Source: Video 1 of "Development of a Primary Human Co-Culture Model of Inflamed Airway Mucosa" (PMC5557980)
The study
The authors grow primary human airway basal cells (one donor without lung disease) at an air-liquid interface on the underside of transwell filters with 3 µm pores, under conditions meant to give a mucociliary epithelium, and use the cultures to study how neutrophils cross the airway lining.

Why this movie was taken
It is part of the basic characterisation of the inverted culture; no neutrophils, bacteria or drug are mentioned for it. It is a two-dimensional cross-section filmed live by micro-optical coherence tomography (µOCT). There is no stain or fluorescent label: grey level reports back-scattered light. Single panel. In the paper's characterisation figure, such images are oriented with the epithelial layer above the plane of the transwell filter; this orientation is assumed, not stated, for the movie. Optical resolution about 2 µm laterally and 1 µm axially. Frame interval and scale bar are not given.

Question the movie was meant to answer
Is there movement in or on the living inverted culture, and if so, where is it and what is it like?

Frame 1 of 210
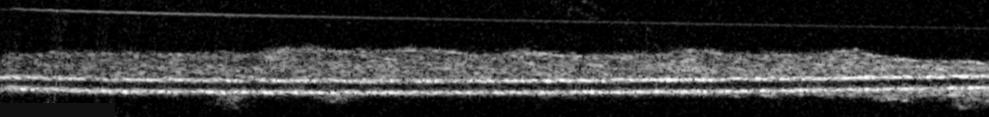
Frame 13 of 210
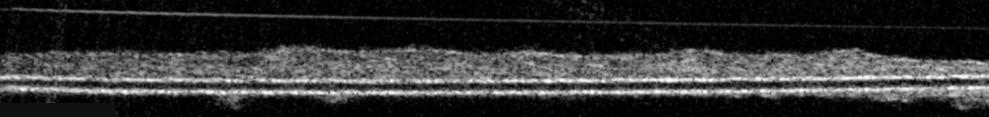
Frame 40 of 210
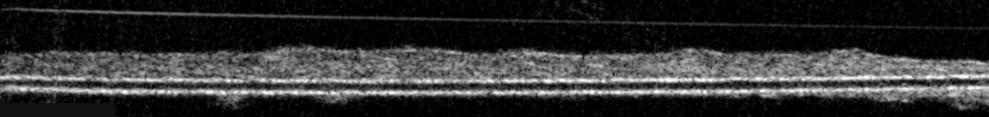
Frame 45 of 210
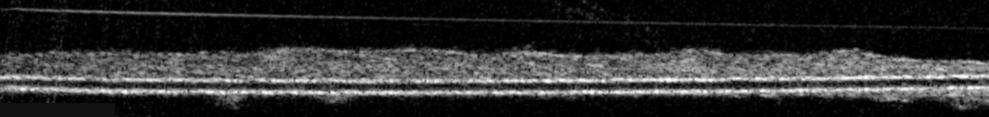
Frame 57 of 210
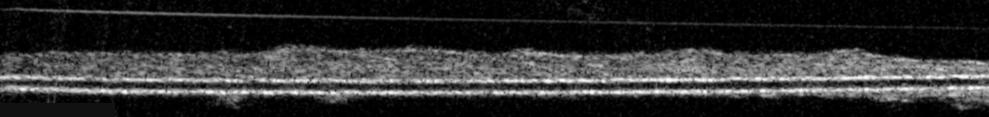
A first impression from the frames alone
Neighbouring tufts beat at different steady rates and do not entrain. The notes measure about 7.6 and 9.6-9.7 frames per cycle for adjacent patches on the first crest, and 6.2, 8.2 and 8.9 elsewhere, similar in both halves of the movie. Cilia close together are expected to couple through the fluid, and cilia of one cell usually share a rate. Inference: the boundary between the two rates may mark a border between two ciliated cells, with coupling too weak to lock them, perhaps through sparse ciliation, misaligned polarity or incomplete maturation. This would limit metachronal waves and could help explain why no transport is seen. Different rates also argue against vibration of the whole culture.

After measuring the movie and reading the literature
Neighbouring cilia patches beat at different rates
In one film of one airway culture, most closely spaced patches of beating cilia (9 of 13 pairs) keep different steady rhythms, probably because they belong to different cells, which fits patchy rhythms already described in other ciliated tissues.

What cannot be tested comes first. This is one film of one field, with no stain, no face-on view and no second fast movie, so cell borders, beat direction, maturity and any effect on mucus transport remain unknown.

Multiciliated airway cells row the fluid above them. The first reader said that neighbouring tufts here keep different rhythms. Most do. An automatic search found 22 beating patches, 20 with a steady rate in both halves. Among 13 close pairs, 9 differ clearly in both halves; 4 do not, and one of these (x=514 and 550) has almost one rate.

The clearest case is the first crest. A patch nine columns wide beats every 7.59 frames; the next, about four columns away, every 9.77; a third returns to 7.69. The border is a step, with each rate almost vanishing inside the other patch. The bootstrap intervals ignore slow wander and are too narrow for some patches, but in short windows the first two crest patches stay well apart.

Artefacts do not explain this. The space above gives no beating by the same test. One beat cannot alias to two rates under one frame clock. The sample vibrates at about 21-22 frames per cycle, and the line above the culture carries neither crest rate; the membrane below carries some, which I read, untested, as shadowing by the cilia above.

Do the patches pull on each other? I tested one pair. It slips about 5.5 cycles with no detectable pulling; planted coupling shows that strong coupling would have been seen and weak coupling would not. Across the film, neighbours are no more and no less alike than shuffled patches. An earlier hint that they differ more than chance came from hand-chosen patches and is withdrawn.

The likely reading is two ciliated cells with their own rates, too weakly coupled to lock. It rests on patch size, if pixels are square, and on separated tufts in Figure 1H. Two bundles of one cell remain possible, and tufts may touch, or fail to touch, outside the plane.

The source paper uses the film to say that cilia beat and maps them as separate tufts; I found no rates in the text, Figure 1 or supplement.

The kind of result is known: patchy frequency maps in human ALI cultures, stable frequency patches in zebrafish nose, and several frequencies in human bronchi by µOCT. The first two also weaken the reader's idea that unequal rates limit waves. What is left is a clean, ordinary example in an inverted culture.

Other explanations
1) Aliasing of one common beat: about 1 %. One frequency at one frame rate cannot appear as two, and the crest ratio 1.29 is not harmonic. Absolute rates could still be aliased, as the frame interval is unknown; 32-40 fps is typical for the published system.

2) Noise or estimate error: under 1 % for the crest pair; possible for weak patches (367, 637).

3) Whole-culture vibration: excluded as the source. The common vibration is at about 0.046-0.05 cycles/frame. The line above the culture has no power at the crest rates (1.05, 1.08). AGAINST a clean separation: the upper membrane line below the crest does carry some (3.15, 3.56). I read this as shadowing or path change by the cilia above; untested.

4) One travelling wave: rejected across the crest pair, as it needs one frequency. Within the patch at x=322-332 phase does change by about 0.3 cycle over 10 columns, so local wave-like order is possible inside a patch.

5) Two bundles of one cell at two rates: about 12 %. Not excluded without membranes.

6) Apparent neighbours are not in contact, or are cut out of plane: about 25 % as a contributing factor; leaves rates intact but weakens "coupling too weak".

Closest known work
Nearest: PMC13672628 (opened). Human airway ALI cultures: beat-frequency map is patchy, and frequency discontinuities are considered as a cause of lost coordination, with only a weak association. Differs: en face reflection video, not an inverted culture in cross-section. It counts against the reader's claim that rate differences limit waves.

PMC9940908 (opened): zebrafish nose; stable frequency patches, cilia of one cell tend to share a rate, heterogeneity keeps synchrony local. Differs: species, single-cell labels; metachronal waves persist despite heterogeneity, again against the reader's wider claim.

PMC11444503 (opened): human bronchi and ferret trachea by µOCT; non-metachronous regions show "several frequencies present in the CBF plot" and transport is slower. Same imaging; explant.

PMC10394421 (opened): per-pixel frequency maps and distributions of ALI cultures. PMC3553101 (opened): µOCT beat frequency in human cultures, averages. PMC6467870 (opened): coordination length in CF cultures falls when mucus is removed.

Left as new: only the example itself, a step in rate between patches in an inverted 3 µm culture seen in cross-section, with a rough upper bound on coupling for one pair.

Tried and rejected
Duplicate or spliced frames (none). Common vibration (about 21-22 frames, not tuft rates). Convergence with Hann window, padding, halves and 84-frame windows (none for the crest pair). Neighbours more different than chance (hand-chosen p about 0.01; automatic p=0.44; withdrawn). Neighbours more alike than chance (p=0.56). Phase pulling with planted positive control (none detectable in one pair). Patches at x=294 and 327 show almost no net slip, but their rates are close enough for chance. Relative phase of weak patches (315, 358) too noisy. The pixel statistic on Videos 2 and 4 is dominated by the on-screen clock and the movies are too slow; not used as an absence test.

